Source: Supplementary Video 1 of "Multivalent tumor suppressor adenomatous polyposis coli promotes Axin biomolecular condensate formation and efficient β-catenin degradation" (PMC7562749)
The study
The authors purify fragments of the tumor suppressor APC, a component of the β-catenin destruction complex, and study the physical behaviour of its long disordered region in solution and in colorectal cancer cells.

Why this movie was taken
One fragment, APC 20R2-7 (amino acids 1351–2070, with β-catenin and Axin binding motifs), forms micrometre-sized spherical granules when salt is lowered. This is a fluorescence recovery after photobleaching (FRAP) test of these granules. There are no cells: recombinant protein made in E. coli is at 25 µM in 150 mM NaCl, with 5% SNAP-tagged 20R2-7 labelled with SNAP-Surface 549 added, so grey-level brightness reports labelled protein. A laser bleaches an area of up to half of a selected granule; unbleached granules serve as reference. Spinning disk confocal, 63× objective, 30–60 min after sample preparation. Single panel, 100 frames, one every 10 s according to the methods (no printed clock). The analysis used 5 pre-bleach images. Scale bar 2 µm.

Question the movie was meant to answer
Does fluorescence in the bleached area change over time after bleaching, and if so how and how fast?

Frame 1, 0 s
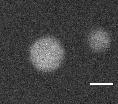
Purified APC 20R2-7, a long disordered piece of the tumour suppressor, has separated here into protein-rich granules surrounded by dilute solution. With no cells, Axin or β-catenin present, the granules must be held together by APC's contacts with itself, probably many weak ones spread along each flexible chain. Lowering the salt promotes assembly, which points to electrostatic attraction, since salt ions screen charges. About one molecule in twenty carries the SNAP dye, so brightness reports where labelled APC is concentrated.

This appears to be the state before bleaching. The granule about 3 µm across is round and evenly filled with labelled protein, with no dark core, shell or bleached sector; its fine speckle is camera noise. A neighbour about 2 µm across is dimmer and softer-edged, probably because it is smaller or lies partly out of the focal plane, and it can serve as the unbleached reference.

Roundness suggests that surface tension shaped the granules while they were fluid, but they could have stiffened since, as other condensates do with age. Bleaching part of one granule tests this: mobile chains would mix bleached and unbleached molecules and refill the area, perhaps helped by exchange with solution, whereas a locked network would keep the dark patch.

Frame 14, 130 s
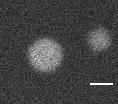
The granules hold steady over these 130 s: both stay round and keep their size, and neither visibly grows, shrinks or fuses. The dense APC phase is therefore stable on this timescale, though that does not show whether its chains are mobile, since molecules could be exchanging inside without any net change.

No bleached sector appears in the larger granule, which stays evenly filled with labelled APC. The five pre-bleach images would put the laser pulse near 50 s, yet the granule is still uniform at 60 s. Very fast internal mixing could erase a dark patch, but redistributing bleached molecules should leave the whole granule clearly dimmer than its neighbour, and it does not. More likely, the bleach has not yet happened and this is a longer baseline. Any slight dimming of both granules is close to the noise and would probably reflect dye loss from imaging. The few bright points now seen inside are probably noise too, not new clusters.

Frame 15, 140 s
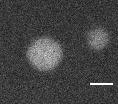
The granules did not visibly change in these 10 s. Both stay round and similar in size, and labelled APC still fills the larger one from edge to edge, with no dark sector and no clear dimming relative to its neighbour. There is still no sign that the laser has bleached part of it, so nothing yet tests whether the APC chains can move.

The bright points seen inside the larger granule at 130 s are gone, which supports reading them as noise rather than lasting APC clusters. Their loss is not evidence of mixing either, since the fine speckle differs everywhere, including in the solution outside. The even signal fits a single dense phase at this resolution, but a fluid and a stiff network of self-associating chains would look equally uniform before bleaching.

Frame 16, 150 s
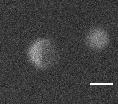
The laser has now destroyed the dye on much of the larger granule, in the part facing its neighbour, so labelled APC is bright only on the far side. The protein itself has probably not left: bleaching silences the dye but leaves the chains in place, and the dark part still glows faintly above the solution. The neighbour keeps its shape and nearly its brightness, so the loss is local, not a focus shift or general fading. This confirms that the earlier frames were all baseline.

The boundary between the two parts is still distinct, so APC chains did not mix across the granule before this image. The delay since the pulse is under 10 s but unknown, so slow mixing and a locked network both remain possible. The surviving side looks somewhat dimmer than before, probably from stray bleaching light, though early exchange with bleached chains could contribute.

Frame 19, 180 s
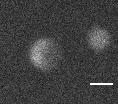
Labelled APC is returning to the bleached part, which rises from about 18% to 27% of its pre-bleach signal between 150 and 180 s. The boundary also softens a little by 160–180 s, so some chains are probably crossing it, with bleached ones moving the other way. The once-dark part now glows enough to show the granule's round outline again, although the edge facing the neighbour is still dimmest.

The gain is not confined to the boundary. The outer bleached edge brightens about as much as the middle, and the surviving side does not dim. Mixing within the imaged plane alone should begin at the boundary and cost the surviving side what the dark side gains; in other half-bleached condensates the unbleached half does dim as the bleached half recovers (PMC9758202). A further source therefore probably contributes: exchange with solution, chains from less-bleached depths of the granule, or dye returning from a dark state.

A fully inert patch is unlikely unless dye recovery explains it all. Recovery is far from complete after 30 s, so any exchange is slow, probably because many weak contacts must keep breaking and re-forming.

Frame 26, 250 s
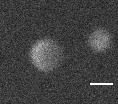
The bleached part keeps regaining labelled APC, from about 27% to 38% of its pre-bleach signal, so the contrast between the two sides shrinks to roughly four-fifths of its value just after the pulse. By 240–250 s a shallow gradient runs through the bleached part, lowest at the edge facing the neighbour, but the steepest step still lies near the original boundary.

The surviving side has not dimmed, as trading labelled chains for bleached ones alone would require, and the neighbour is also steady. Signal in the imaged plane is therefore rising overall. No bright rim has formed, so simple entry at the visible edge does not explain it either. A broad rise fits arrival from above and below the plane or dye recovery, with limited mixing across the boundary.

The gradient keeps its direction, so the granule has not simply rolled over. About 100 s after bleaching, the boundary has spread only a few tenths of a micrometre, which suggests sideways diffusion of less than about 0.001 µm²/s. That is consistent with a very viscous fluid or a network whose bonds keep reforming, and an immobile fraction of APC remains possible.

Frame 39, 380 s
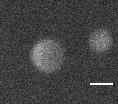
The bleached part still regains labelled APC, but more slowly, reaching nearly half of its pre-bleach signal by 380 s. The edge facing the neighbour now stands out from the solution, and the whole round outline is visible by 340–380 s. The far side remains much brighter, with the gradient in the same direction: the contrast between the sides is still over 60% of that just after the pulse.

The outer bleached edge has almost caught up with the middle of the bleached part, while the step near the old boundary persists. That is not what mixing from the surviving side alone would give, since chains should reach the far edge last. The surviving side has kept its brightness too, so about 40% of the signal lost from this plane has come back without being taken from there. Exchange with solution, movement from less-bleached depths, or dye recovery probably supplies much of it.

Sideways mixing is therefore slower than the refilling suggests, and diffusion of a few ten-thousandths of a µm²/s would suffice for the softened boundary. A slower or trapped APC fraction could also sustain the step. The neighbour stays round and shows no clear further fading.

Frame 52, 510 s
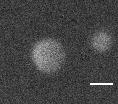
The bleached part gains labelled APC only slowly now, from nearly half to a little over half of its pre-bleach signal. Labelled APC shows right up to the bleached edge, but the two sides are far from even: averaged over 490–530 s, the bleached side is still almost 40% dimmer than the surviving side. A view that looks more even, as at 510 s, is within the noise.

About 360 s after bleaching, half of the initial contrast remains, and the step still lies near the original boundary. Chains are therefore crossing the granule very slowly, or some APC is held by longer-lived contacts. The surviving side has kept nearly all its brightness, so supply from outside the imaged plane or dye recovery still seems to account for much of the gain.

The bleached granule stays close to 2.9 µm across and nearly round, so no large net gain or loss of protein accompanies the recovery. The neighbour turns dimmer and softer-edged rather abruptly, by 470–490 s, which suggests a slight focus shift more than imaging dye loss; dissolution is less likely while the larger granule holds steady.

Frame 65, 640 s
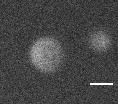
Recovery has nearly levelled off with the two sides of the granule still unequal. Labelled APC fills the bleached part to its edge at about 55% of its pre-bleach signal, and this side remains over a third dimmer than the surviving one at 600–650 s. The more even look around 600–620 s is noise, since the slope is present on average throughout.

About 490 s after bleaching, roughly half of the initial contrast persists and has hardly changed over these 130 s. Diffusion of a few thousandths of a µm²/s would have removed nearly all of it by now. Either all chains move much more slowly than that, or part of the APC is held by longer-lived contacts while a more mobile part has already exchanged. Within the bleached part the signal is now almost flat out to the rim, so what remains is mainly the softened step at the old boundary.

The neighbour persists at a similar size without clear further fading, which weakens the idea that it was dissolving.

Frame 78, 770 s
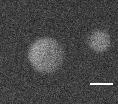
The APC granule shows at most a slight further recovery over these 130 s. The side away from the neighbour is still clearly brighter when frames are taken together, with the bleached side about a third dimmer at 700–770 s; the more even single views are within the noise. About 620 s after bleaching, half of the initial contrast remains. This is more than uniform diffusion at 0.001 µm²/s would leave, so slower mixing or a long-lived fraction of APC is needed; this movie cannot separate the two.

The slope has kept its direction throughout. A free granule this size should tumble in water within tens of seconds, so this one is probably resting on or stuck to the glass, and rotation did not produce the recovery. Another granule, blurred and so out of focus, passes about 3 µm from the bleached one at 650 s, reaches the field edge at 660 s and is gone by 670 s. Some granules therefore still drift freely, and this one went by without visible contact.

The neighbour looks sharper and brighter by 750–770 s, so its earlier softening was probably a focus change, not dissolution or mainly dye loss.

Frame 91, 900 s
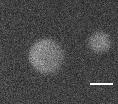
The APC granules change little over these 130 s, and any further recovery is barely larger than the noise. The bleached part stays a third dimmer than the surviving side on average, and the softened step is still near the original boundary. The more even look at 900 s resembles earlier single frames and is not by itself a change.

About 750 s after bleaching, diffusion at 0.001 µm²/s would leave roughly a fifth to a quarter of the slowest side-to-side gradient in a granule this size, and 0.003 µm²/s almost none. Over 40% of the initial contrast remains. Uniform mixing at those rates is therefore too fast; all chains may diffuse at a few ten-thousandths of a µm²/s, or a sizeable fraction may be held by longer-lived contacts. Since the surviving side has hardly dimmed since the pulse, much of the earlier refilling probably did not come from it.

Both granules keep nearly the same size and shape, and the slight shift they share looks like stage drift, which supports their being attached to the glass. They never touch, so this movie cannot show whether the APC phase is fluid enough to fuse.

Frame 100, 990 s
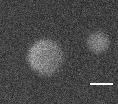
The APC granule shows little further change over these last 90 s. The bleached part ends at about 60% of its pre-bleach signal, still nearly a third dimmer than the side away from the neighbour. The granule was even before the pulse, so this difference was left by the bleach rather than by uneven lighting.

Over the 840 s since bleaching, the dark area recovered about half of what it lost, with a half-time near 150 s followed by a slow tail. It brightened broadly, out to its rim, while the surviving side kept its brightness and the old boundary only softened. APC 20R2-7 therefore seems to form a very slow, viscous or continually rebonding phase in which sideways mixing is limited, and much of the returning signal probably came from solution, from less-bleached depths, or from dye recovery. Both granules remain stable, consistent with individual contacts breaking and re-forming while the assembly persists; the neighbour's slight fading at the end fits focus or dye loss.

APC in cells, with β-catenin and Axin present, cannot be judged from this. For comparison, the related APC2 in Axin puncta of colorectal cancer cells recovers to about 40% with a half-time of 150 s (PMC4568445).

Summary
Purified APC 20R2-7 condenses into round granules held together by its own contacts, probably many weak and partly electrostatic ones. From 0 to 140 s, labelled APC fills the larger granule, just under 3 µm across, evenly. By 150 s the laser has destroyed most dye in the part facing the neighbour, leaving about 18% of the signal, probably without removing protein. The bleached part then brightens to about 27% by 180 s, 38% by 250 s, nearly half by 380 s and 55% by 640 s, and ends near 60%. The boundary softens but stays recognisable: at 910–990 s the bleached part is still nearly a third dimmer than the surviving side.

The surviving side does not dim as the bleached part fills, and the bleached part brightens out to its rim. Mixing between the two sides therefore cannot account for the recovery alone. Some labelled APC probably arrives from solution or from less-bleached depths, or some dye recovers. The unbleached neighbour, a little under 2 µm across, varies with focus but persists. One loose granule drifts past at 650–660 s without visible contact.

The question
Yes, fluorescence returns to the bleached area, slowly and incompletely. Frames at 140 and 150 s show the loss; 160–380 s show most of the return; after about 600 s little more is gained. The bleached part regains about half of what it lost, with a half-time near 150 s, before any correction for imaging dye loss or focus. The contrast between the sides falls to about half by 510 s and to about 40% by 990 s.

How it returns is only partly answered. Diffusion inside the imaged granule alone fits poorly, because it predicts that the surviving side should dim strongly. Allowing a supply shared across the granule fits better, with sideways diffusion of roughly 0.0001–0.0005 µm²/s. That value is model-dependent and from one granule, so the mobile fraction and the share supplied from outside remain open.

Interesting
1. Signal in the imaged plane rises by about half of what the pulse removed, with no dimming of the far side. In other condensates, strong internal mixing makes the unbleached half dim (PMC9758202). I am confident of the rise, but not its cause. Measure summed z-stacks after whole-granule and half-granule bleaching, with fixed granules controlling for dye recovery.

2. The bleach boundary survives 840 s. The second FRAP movie of this study also keeps a step near the old boundary while its bleached side rises to about 60%, and its granule becomes narrower along the bleaching direction. APC may mix very slowly, contain a long-lived fraction, or have been cross-linked by the laser. Confidence in the lasting step is high; in its cause, low. Vary laser dose and bleach size, and bleach the same granule twice.

3. Two unequal granules coexist for 990 s without clear growth of one at the other's expense. In the study's fusion movies, 20R2-7 droplets that touch do merge and become rounder, so they were not rigid in those samples. Transfer of protein through solution may simply be slow, or these granules may have stiffened. I am fairly sure of the stability. Follow many granules for hours while measuring dissolved APC, and compare fusion speed with FRAP in fresh and aged granules.

